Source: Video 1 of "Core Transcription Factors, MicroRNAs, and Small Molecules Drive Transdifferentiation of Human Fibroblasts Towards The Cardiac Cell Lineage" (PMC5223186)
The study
The authors try to convert human dermal fibroblasts directly into cardiomyocyte-like cells in culture. They use doxycycline-induced expression of five cardiac transcription factors (GATA4, TBX5, MEF2C, MYOCD, NKX2-5), one delivery of the microRNAs miR-1 and miR-133a, and medium containing a JAK1 inhibitor and sodium butyrate. They then test how far the treated cells resemble heart cells.

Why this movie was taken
It is part of the description of calcium activity in the treated cells. The cells carry the calcium sensor GCaMP3 (green, brighter when cytoplasmic calcium rises) under the cardiac TNNT2 promoter, so only cells using that promoter should make the sensor. They are bathed in Tyrode's solution at 37 °C, receive no stimulation and are simply watched by inverted widefield fluorescence microscopy. There is one panel, green channel only. The movie plays at 10x real speed; the frame interval, scale and exact culture day are not stated for this file, and no clock is visible in the first and last frames.

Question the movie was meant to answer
Does cytoplasmic calcium change over time in unstimulated treated cells, and if so, in which cells and with what pattern?

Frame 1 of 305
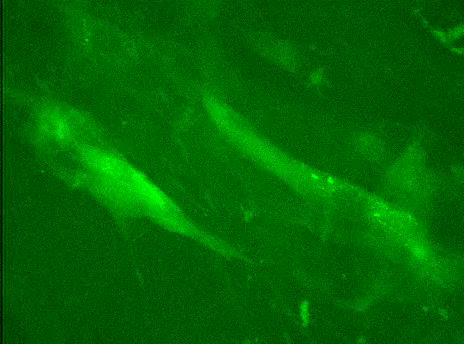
These are human dermal fibroblasts being pushed toward a heart-cell identity, and a few have switched on the cardiac TNNT2 promoter strongly enough to fill their cytoplasm with GCaMP3. Two stand out: a broad, tapering spindle cell with a thick, bright body, and a long, thin neighbour lying roughly parallel to it. Fainter cells around them probably make little sensor or sit out of focus, so conversion looks uneven, although dim autofluorescence could contribute.

In a working cardiomyocyte, depolarization opens L-type calcium channels, the entering calcium triggers ryanodine receptors to release more from the sarcoplasmic reticulum, and SERCA and the sodium-calcium exchanger then clear it, giving a brief rise throughout the cell with each beat. Fibroblasts can also produce calcium signals, usually slower, IP3-driven ones, so a rise alone would not prove a cardiac mechanism. With no pacing, any repeated rise here must arise within the culture itself.

At this moment the spindle cell is the brightest, but one frame cannot tell high calcium from abundant sensor or a thicker cell body. The small bright grains in the long cell are probably sensor aggregates or autofluorescent lysosomes; calcium-driven signal should fluctuate, whereas these should stay steady.

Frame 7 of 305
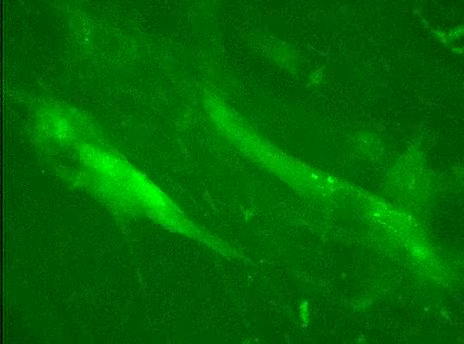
The treated cells stay close to a calcium baseline through most of this interval, with release and entry apparently balanced by clearance. The spindle cell's GCaMP3 signal is nearly flat until the last frame, when its body, including the end nearest the rounded bright region, looks slightly brighter. The long neighbour shows no comparable rise.

That late change could be the first part of a calcium rise confined to the spindle cell, but it is small and rests on one frame, in which the image also looks smoother, so it is not yet an event. If it is real, the next frames should show the signal climbing across the cell body and then falling.

The steady stretch suggests that much of the spindle cell's brightness is standing signal, probably from abundant sensor in a thick cell, though sustained high calcium is not excluded. The long cell's grains also hold steady, as expected of aggregates or lysosomes.

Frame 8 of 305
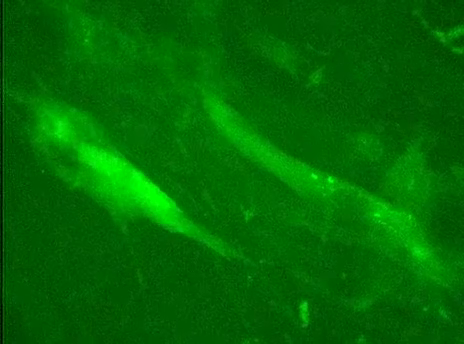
The spindle cell is now raising its cytoplasmic calcium. GCaMP3 signal climbs along the main body, so the two brightest patches merge into one band, and the rounded blunt end brightens by at least as much while the taper follows more weakly. This second step upward strengthens the earlier hint that a rise had begun.

The rise may not belong to this cell alone. Dim, out-of-focus cells beyond the blunt end brighten in the same frame, and the end of the long neighbour that runs into a dim strand gains a little, while the middle of that neighbour stays level. Its unequal response, and the nearly unchanged empty background, argue against a change in illumination. A calcium signal shared among cells is therefore already possible.

The body brightens broadly, with no front visibly crossing it. That would fit calcium release from many sites at nearly the same time, as when depolarization triggers ryanodine receptors, but an IP3-driven release that spread between frames would look the same. The brightest core is near the display's ceiling, so the rise there may be underestimated. The blunt end responds like the rest of the cell, so it is probably part of it or a tightly coupled partner.

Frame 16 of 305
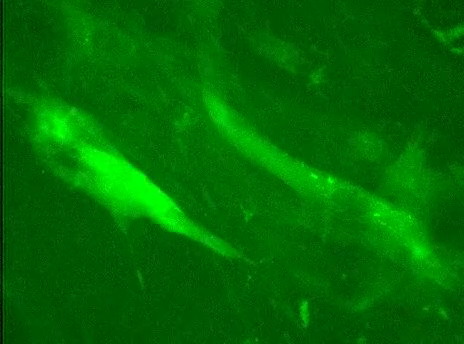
The spindle cell drives its calcium close to a peak, and neighbouring cells rise with it. GCaMP3 signal builds until most of the thick body forms one bright block, the blunt end fills and the taper brightens almost to its tip. The core is now at the display's ceiling, so the taper and thinner margins report the rise better.

The long neighbour joins in: its two end regions brighten clearly, by roughly two fifths of the rise in the spindle cell's flank, while its middle lags and is still climbing. Dimmer cells around them also brighten, but a static bright particle does not, so this is not the lamp. The delay along the neighbour also argues against light scattered from the spindle cell. Calcium is therefore rising in a local group. Gap junctions, released ATP or a shared trigger could link the cells; astrocyte calcium waves use gap junctions nearby and ATP farther away (PMC5640625).

The climb takes about six frames. At 10x, an ordinary playback rate of 10 to 30 frames per second would make this last seconds. A cardiomyocyte's calcium upstroke takes tens of milliseconds, and GCaMP3's own lag is too short to explain the difference. Sustained release or entry is likelier than one beat, perhaps IP3-driven or through immature, poorly coupled cardiac machinery.

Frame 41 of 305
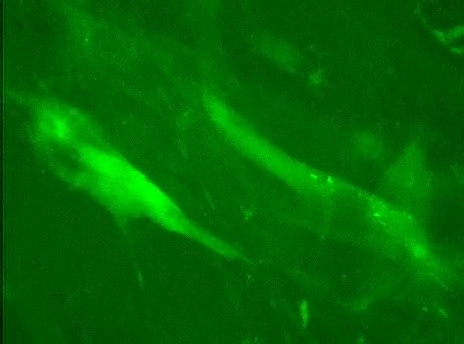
The spindle cell passes its calcium peak early in this interval, and clearance now slowly outpaces release and entry. GCaMP3 signal stays high across the body for most of the time, then eases down until the saturated core has narrowed, the two original bright patches begin to reappear and the taper has dimmed. Saturation hides the core's exact peak, but the taper peaks too, so the turn is real.

The neighbours follow their own timing. The long neighbour's middle keeps brightening for several frames after the spindle cell has levelled off, then falls, while its grain-rich far part is already falling. The dimmer cells decline as well. Such cell-specific timing fits linked cells that each release and clear calcium at their own pace.

The spindle cell's fall, like its rise, probably takes seconds, whereas a cardiomyocyte usually clears a beat within about a second; GCaMP3 releases calcium with a half-time near 0.13 s at 37 °C (PMC4630588), so the sensor does not explain the gap. Continued release or entry probably opposes the pumps and exchanger, or SERCA uptake is weak. The cell's outline and tip hold their place, so the rise produced no visible shortening; working sarcomeres may be lacking.

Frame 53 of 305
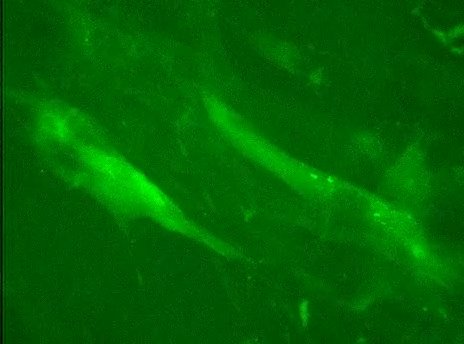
The spindle cell clears nearly all of its first calcium rise, and the cells around it recover alongside it. GCaMP3 signal falls along the body, blunt end and taper together, with most of the drop in the first half of the interval and smaller steps after that. This slowing would fit pumps and exchangers that remove less as calcium nears rest, although release may also be tailing off.

The long neighbour dims too, along its whole length, and its unequal segments converge on a resting level. A static bright particle hardly changes over the same frames, so bleaching or a lamp change does not explain the fall. The shared recovery means that the group's drive has ended in all of these cells, not only in the brightest.

The spindle core is now below the display's ceiling, and its two bright patches separate again, the one nearer the taper staying stronger. Their return in the same places supports standing signal from a thick, sensor-rich body rather than local calcium stores. The rise stayed above half its height for about 31 frames, probably more than ten seconds at ordinary playback rates and far longer than a heartbeat. The cells have not yet fired again, so rhythm remains untested.

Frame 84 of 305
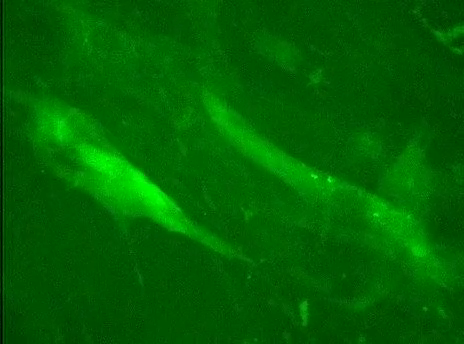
The spindle cell starts a second calcium rise after a quiet phase, so its signalling repeats without outside stimulation. GCaMP3 signal settles near a resting level and drifts slightly down, as bleaching would cause. The main body then begins to brighten about two frames before the end, and by the last frame its patches are merging again, as at the first onset.

The two rises begin about 76 frames apart, probably tens of seconds at ordinary playback rates. During the pause, the cell may be refilling its stores through SERCA while release channels or IP3 signalling recover. Such slow cycling is known in fibroblasts and some immature cardiac cells; in human cardiac stem cells differentiating toward muscle, slow oscillations depend on sodium-calcium exchange, and IP3 receptor block alters their size and duration (PMC7646077). Repetition alone therefore does not identify a cardiac mechanism, and two onsets cannot establish a regular rhythm.

The dim cells beyond the blunt end stir in the same frames, and the strand end of the long neighbour lifts slightly, while that cell's middle is still at rest. The second rise thus seems to be starting in a group again, although which cell leads cannot be told from differences of a frame or less.

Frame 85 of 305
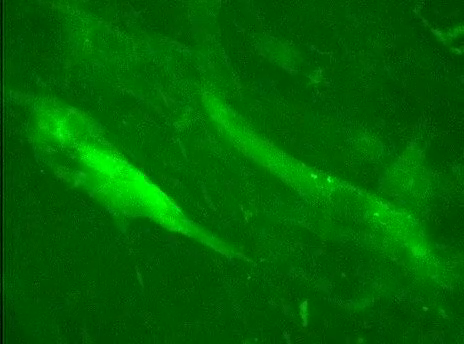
The spindle cell's calcium is still rising, which confirms that the second rise is real. GCaMP3 signal takes another step up along the main body, filling the gap between the two brightest patches. The blunt end and the thinner flank brighten by a similar amount, and the taper by less.

The rise is not confined to this cell. The dim cells beyond the blunt end brighten in the same frame, and both end regions of the long neighbour step up, while its middle has not yet moved. This is the order seen in the first rise, so the same group is being recruited in the same way. A signal passing between cells, or a common trigger to which the neighbour's middle responds late, would both give this pattern.

Within the spindle cell there is no visible front, which suggests that the same release machinery is re-engaged across the body, probably from stores refilled during the pause, though entry through the plasma membrane could contribute. Climbing over successive frames again, rather than jumping to a peak, looks more like the earlier slow transient than a cardiac upstroke, but the peak and decay are still to come.

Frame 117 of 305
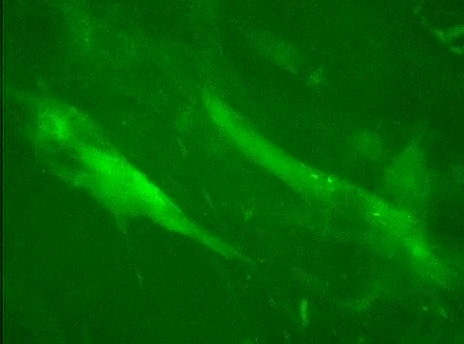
The spindle cell completes its second calcium peak and is almost back to rest. GCaMP3 signal fills the body, blunt end and taper within about ten frames of onset, stays high until about two thirds of the way through the interval, then falls quickly until the two original patches separate again.

This rise is shorter than the first: it stays above half its height for about 27 frames instead of 31, and by the end it is further recovered than the first rise was after the same delay. The cycle is self-limiting, with release or entry outpacing clearance and then weakening as stores deplete or channels inactivate, but its duration is not fixed. Less refilled stores or slightly faster clearance could each shorten it. Saturation hides any small difference in core amplitude. The broad top again looks unlike a single cardiac beat, though it does not exclude immature cardiac machinery.

The long neighbour rises and recovers with it: its ends peak at about the same time as the spindle cell, its middle several frames later, and all return toward rest together. The dimmer cells do the same. A second event with the same order makes linked cells, or a shared trigger, much likelier than coincidence. The spindle cell's outline shows no clear shortening.

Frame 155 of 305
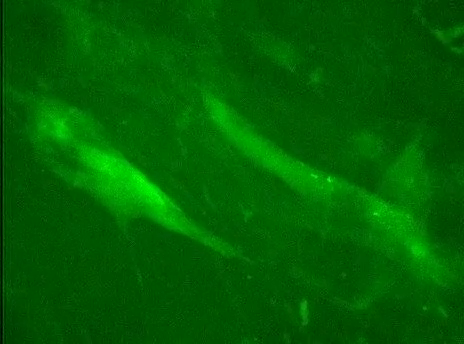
The spindle cell finishes clearing its second calcium rise, settles into a quiet phase and then begins to creep upward. Its GCaMP3 signal slips a little further for the first dozen frames, then climbs very slowly through the rest of the interval along the body and blunt end, by roughly a tenth of a full rise. The long neighbour and the dimmer cells stay level or drift down, and static particles keep bleaching, so the creep belongs to this cell and is not the lamp.

Recovery to much the same level as before suggests that the cell removes what each rise adds, rather than ratcheting toward calcium overload. The creep could be store-operated entry that helps refill the stores, a growing leak from stores as they fill, or slow depolarization of a pacemaker kind. The sensor reports only cytoplasm and cannot separate these. A slow foot of this sort could bring the cell to a threshold for the next release.

The first two rises began about 76 frames apart, so if that spacing holds a third should begin soon, which would test regularity.

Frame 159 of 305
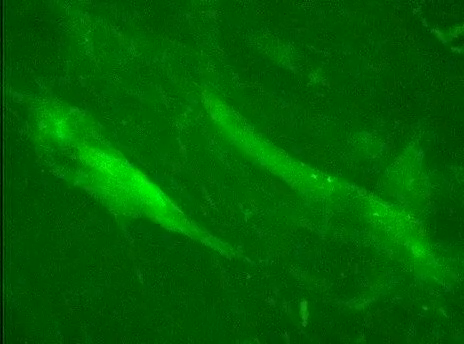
The spindle cell stays near calcium rest for most of this short interval and may now be leaving it. Its GCaMP3 signal continues its slow upward creep, then in the last frame the body brightens slightly more between the two patches and into the base of the taper. The step is still small, so it counts only as a possible third onset.

The timing makes it worth watching, because it falls about 76 frames after the second onset, matching the earlier spacing. If it is confirmed, the pause would look set by a recovery process such as store refilling or channels regaining sensitivity, rather than by random triggers. Pacemaker-like membrane activity could also give regular spacing, and the slow creep before onset would suit it.

The long neighbour is still at rest, so nothing suggests an incoming signal from that cell. It joined both earlier rises with its middle lagging, so a group event should recruit it in the frames that follow.

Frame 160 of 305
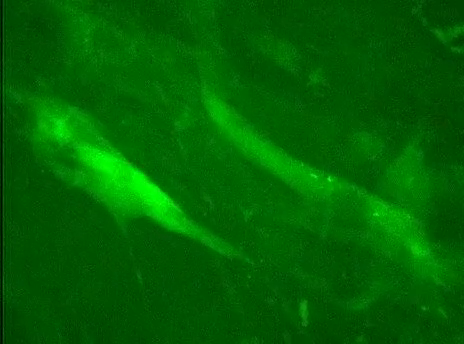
The spindle cell has begun a third calcium rise, so the faint brightening in the previous frame was a real onset. GCaMP3 signal now steps up along the main body: both bright patches enlarge and nearly join, and the flank, blunt end and base of the taper brighten with them. The tip changes less.

Three onsets spaced about 76 frames apart make a fairly regular rhythm more likely than chance triggering, although two intervals are a small sample. A recovery step, such as store refilling or release channels regaining sensitivity, could set the pause. Slow membrane pacemaking remains possible, and calcium imaging alone cannot separate them. Regularity also does not make the mechanism cardiac, since IP3-driven oscillations can be regular too.

The group answers within this same frame. The long neighbour's strand end clearly brightens, its far part less and its middle only slightly, and the dim strand beyond it becomes clearer, as in both earlier rises. Empty background hardly changes, so compression does not explain it. Onsets this close together mean that any signal between the cells crosses in about a frame, or that they share a trigger.

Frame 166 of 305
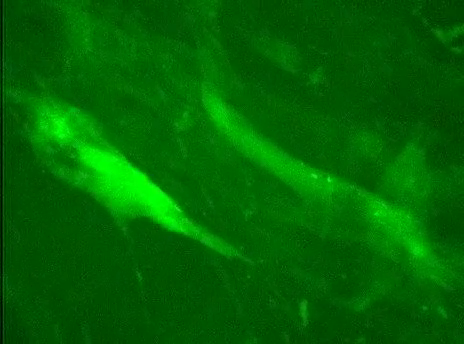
The spindle cell carries its third calcium rise close to the top, with release or entry outrunning clearance at first and the two then drawing nearer to balance. GCaMP3 signal climbs fastest over the first three frames or so, joining the two patches into one bright block, then gains less. The core is again at the display's ceiling, but the unsaturated taper also slows its brightening, so the levelling is probably real. Slowing release as stores empty, calcium feedback on the release channels, or faster pumping could each explain it.

The blunt end brightens as strongly as the body and over the same frames, while a narrow dim gap still separates them. That gap could be a cell border or a sensor-poor region, but the shared timing means that the two behave as one calcium unit.

The long neighbour also rises strongly at both ends, and its middle follows at a slower pace. The dimmer cells climb as well. This is the third time that the ends have led the middle, so the neighbour's delay is a stable property of the group rather than chance. The spindle cell's tip and outline hold their place, giving no sign of contraction.

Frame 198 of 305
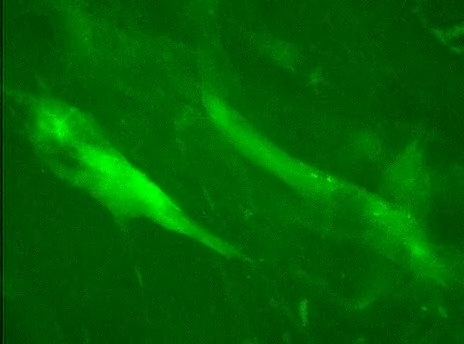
The spindle cell moves from its third calcium peak into recovery as clearance gradually overtakes release and entry. GCaMP3 signal holds near its top for about the first third of the interval, then falls in small steps along the body, blunt end and taper together, until the saturated core has shrunk and the two original patches begin to show again. The lack of a recovery front suggests that pumps and exchangers work along the whole cell, although diffusion could even out local differences.

This rise outlasts the earlier two. It has only just fallen to half its height about 38 frames after onset, a point that the first rise reached after about 33 frames and the second after about 28. The onsets have been evenly spaced, but the high phase varies, so its ending is not set by a fixed timer. Fuller stores, slower channel shutdown or weaker clearance could each prolong it. If the onset rhythm holds, a fourth rise should begin near frame 235, unless the longer rise also delays recovery.

The long neighbour recovers over the same frames, its far part first and its middle last. The spindle outline still shows no shortening.

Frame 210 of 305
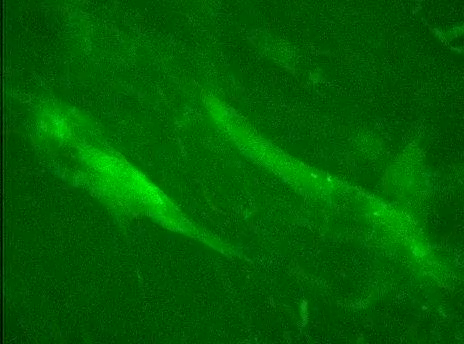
The spindle cell completes its third calcium recovery, as clearance returns the cytoplasm to the level between rises. GCaMP3 signal falls through the body, blunt end and taper together, faster in the first half of the interval than in the second. By the end the core is below the display's ceiling, with its stronger patch again nearer the taper. The long neighbour dims along its length and also reaches its resting level, while static particles change little, so bleaching or a lamp change cannot account for the drop.

The slowing fall near rest repeats the first recovery. It fits pumps and exchangers losing drive as calcium drops, with any remaining release also fading. With saturation gone, the late slowing can be read directly in the thick body as well as in the taper. Although this rise held its plateau longer, its final fall is about as quick, so the variable step seems to be when release stops rather than how fast calcium is then cleared.

The cells probably now enter another refractory pause, in which stores refill and channels recover, though this sensor cannot show either. No new rise has begun, so the expected fourth onset near frame 235 remains the next test of the rhythm.

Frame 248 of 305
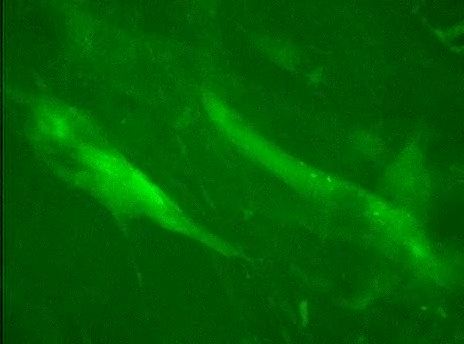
The spindle cell stays quiet past the point where a fourth rise was expected, while its resting calcium slowly creeps up. Its GCaMP3 signal eases slightly at first, then climbs gradually along the body and blunt end by roughly a tenth of a full rise, as it did in the pause before the third. The long neighbour and static particles show no such climb. The earlier rises stayed elevated for tens of frames, so a comparable one would not have been missed here.

The cell is now about 88 frames past its third onset, against about 76 for the first two intervals, which weakens the case for a fixed clock that starts at each onset. Much of the lateness has a simple source: the third rise itself lasted about ten frames longer than the second. Measured from half-recovery, the pause so far is about 51 frames, only just beyond the earlier pauses of 44 and 49. The cells may therefore be timing recovery from the end of each rise.

Pauses that lengthen over successive events are known in IP3-driven spiking, where cumulative store depletion is one explanation (PMC10754692). Falling IP3 drive, lower excitability or cumulative light exposure could also contribute. The persisting standing signal makes loss of sensor an unlikely explanation.

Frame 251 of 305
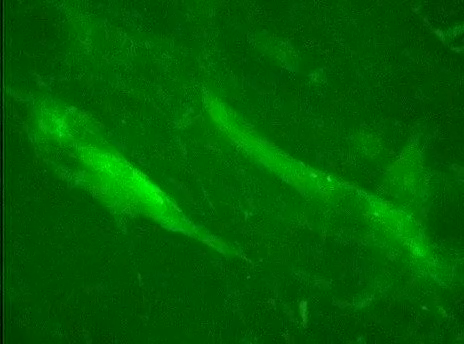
The spindle cell may be starting a fourth calcium rise, later than the rhythm predicted. GCaMP3 signal is flat over the first two frames, then rises slightly in the last frame, mainly in the core of the body, partly filling the gap between the two patches. This zone was among the first to brighten in each earlier rise. The step is small, the blunt end has not moved and the rest of the group shows no clear change, so continued climbing is needed to confirm it.

If confirmed, this interval is about 92 frames against about 76 before, so the cycling has slowed rather than stopped. Part of that delay was spent in the longer third rise and part in a somewhat longer pause. That fits a recovery period that starts when a rise ends, followed by a wait for release to ignite. Slower store refilling or a drifting membrane pacemaker would also fit, and one longer interval cannot separate them.

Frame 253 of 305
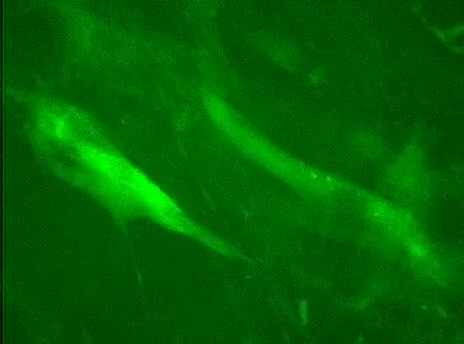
The spindle cell is now clearly in a fourth calcium rise, so the spontaneous cycling has slowed but not stopped. GCaMP3 signal takes a clear step along the body and blunt end in the first new frame, then a larger one that joins the two patches into one bright band and brightens the flank and the base of the taper.

The group is recruited again. Dim cells beyond the blunt end brighten in both frames. The long neighbour's strand end hardly moves at first and then steps up clearly, while its middle has barely begun. Static particles do not change, so neither the lamp nor compression explains it. The delay of about a frame between the spindle cell and this end of the neighbour fits rapid spread between cells, but a common trigger reaching cells with different thresholds would look alike.

A small start followed by a steeper climb would fit regenerative release, in which early calcium opens more release channels. IP3 and ryanodine receptors both do this, so it does not settle the mechanism. The same zones respond after an interval of about 92 frames, suggesting that the release machinery and the links between the cells are intact. Whether the peak and decay match the earlier rises remains to be seen.

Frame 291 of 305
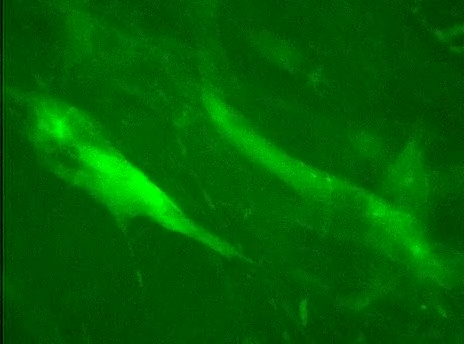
The spindle cell carries its fourth calcium rise through a long peak and into early recovery, with release or entry first outpacing clearance and then losing ground to it. GCaMP3 signal soon fills the body, blunt end and taper, stays high through about the middle of the interval, then eases down without a visible front. By the end the saturated core has narrowed and the two original patches are just starting to reappear.

This rise is still above half its height about 39 frames after onset, when the third had just fallen below half and the first two were further recovered. The last two rises are thus the longest, so the late onset did not simply postpone an unchanged event. Both parts of the cycle, the wait and the high phase, vary. More complete store refilling during the longer wait could prolong release, but the third rise was also long after a wait much like the second's, so slower channel shutdown or weakening clearance must be considered too.

The long neighbour rises through this interval, its ends leading and its middle peaking several frames later, and then begins to recover. The spindle cell's tip and outline still show no shortening.

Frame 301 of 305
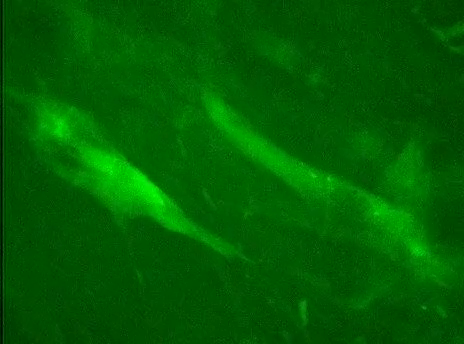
The spindle cell clears most of its fourth calcium rise, with removal now clearly ahead of release and entry. GCaMP3 signal falls quickly and steadily along the body, blunt end, flank and taper together, until most of the core drops below the display's ceiling and the patch nearer the taper again stands out. The long neighbour falls too and is close to rest by the end, while static particles dim only slightly, so bleaching or a lamp change cannot explain the drop.

The rise stayed above half its height for about 40 frames, the longest of the four, against about 31, 27 and 37 before. Yet the final fall takes about ten frames, much as in the earlier recoveries. That points to a variable high phase followed by similar clearance: once release or entry stops, pumps and exchangers still remove calcium at about the same pace, so failing clearance is not the likeliest reason for the longer rises. Slower shutdown of release or entry would fit better.

With four frames left, a fifth onset cannot be tested. The movie supports slow, repeated, unstimulated calcium rises that are shared by neighbouring cells, but cannot show whether cardiac channels drive them.

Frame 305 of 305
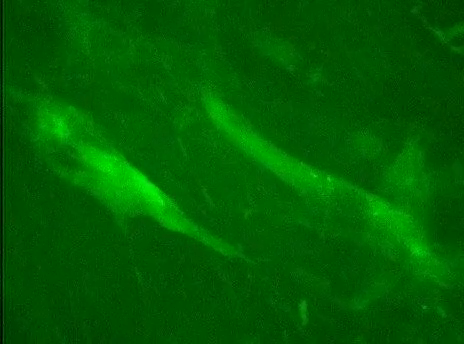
The spindle cell reaches its resting calcium level as the movie ends. GCaMP3 signal eases further along the body, blunt end and flank over these four frames, to about the level held before the fourth rise, while the patch nearer the taper stays strongest. The long neighbour is already at rest. Pumps and exchangers have thus undone this rise as they did the earlier three.

For the movie's question, unstimulated cells raised their calcium four times, and they did so together. The spindle cell gave the largest rises, which spread broadly through it, stayed above half height for about 27 to 40 frames and began about 76, 76 and 92 frames apart. The long neighbour rose each time too, its ends within a frame or two of the spindle cell and its middle several frames later, and dimmer cells nearby joined in. The events therefore suggest coupling or a shared trigger rather than one isolated oscillator. The slow course and absence of visible shortening probably point to store-driven oscillations or immature cardiac handling rather than mature beating; separating these would need channel blockers or voltage recording, and gap-junction or ATP-receptor blockers would test the link.

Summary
Treated fibroblasts that use the TNNT2 promoter make GCaMP3, which brightens when calcium enters the cytoplasm from stores or from outside. Pumps and exchangers then remove that calcium. One spindle-shaped cell completed this cycle four times without stimulation, and its neighbours rose with it each time. The rises began near frames 7, 83, 159 and 251, so the first two intervals were about 76 frames and the third about 92. Each spread through the spindle cell's body, blunt end and taper without a visible front. It stayed above half height for about 31, 27, 37 and 40 frames in turn. In the long pauses before the third and fourth rises, the cell's calcium crept up slowly.

The long neighbour rose less, its ends within a frame or two of the spindle cell and its middle several frames later. Dimmer cells nearby also joined. Static particles did not, which rules out the lamp.

The frame interval is unstated. The companion movie's labelled solution changes fit about 2.5 frames per second; if this movie shares that rate, rises began roughly 30 to 37 seconds apart and stayed above half height for 11 to 16 seconds. That is far slower than a typical cardiomyocyte beat. Store release through IP3 or ryanodine receptors, or slow membrane activity, could drive it.

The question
Yes, cytoplasmic calcium changes over time in unstimulated treated cells. The spindle cell shows it best: its signal climbs at frames 7–16, 82–94, 159–170 and 251–266, and falls at about frames 35–53, 105–122, 183–210 and 285–305. The long neighbour and several dimmer cells rise and fall in the same four events. The pattern is slow, repeated, shared by the group and roughly but not strictly regular.

The movie answers the question clearly for this small group, but only partly for the culture. It shows one field, core saturation hides peak size, and real timing is inferred. It cannot show that the rises are cardiac in mechanism, or that the treatment caused them, because no untreated cells are shown.

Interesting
The cells fired together, with the same order each time. Gap junctions, released ATP or a shared trigger could do this; astrocyte waves use the first nearby and the second farther away (PMC5640625). I am confident of the shared rises but not of their cause or of which cell leads. In the companion movie, at least one cell rose alone before epinephrine, so treated cells do not always act together. Gap-junction block, apyrase and faster imaging would test it.

The fourth rise came late partly because the third lasted about ten frames longer and partly because the pause was about eight frames longer. The final falls were similarly quick, so the end of release or entry may vary more than clearance. In IP3-driven spiking, intervals can lengthen through cumulative store depletion (PMC10754692). Confidence is low to moderate, with four events. Longer unsaturated recordings, with IP3 receptor, ryanodine receptor, SERCA or L-type channel blockers, would test it.

The spindle cell showed no visible shortening despite four broad rises. Its sarcomeres may be missing or immature, or calcium may not have risen enough. I am fairly sure no large shortening occurred, but very small movements could be missed. Alpha-actinin staining, traction-force imaging and calibrated calcium measurement would separate these.

The long cell's brightest grains lost about half or more of their contrast steadily through the movie, as did a static particle outside the cells, and the field hardly drifted sideways. Bleaching of autofluorescent or aggregated material is the likeliest reason, although slow focus drift is not fully excluded. A sensor-free control and LysoTracker would show what the grains are.

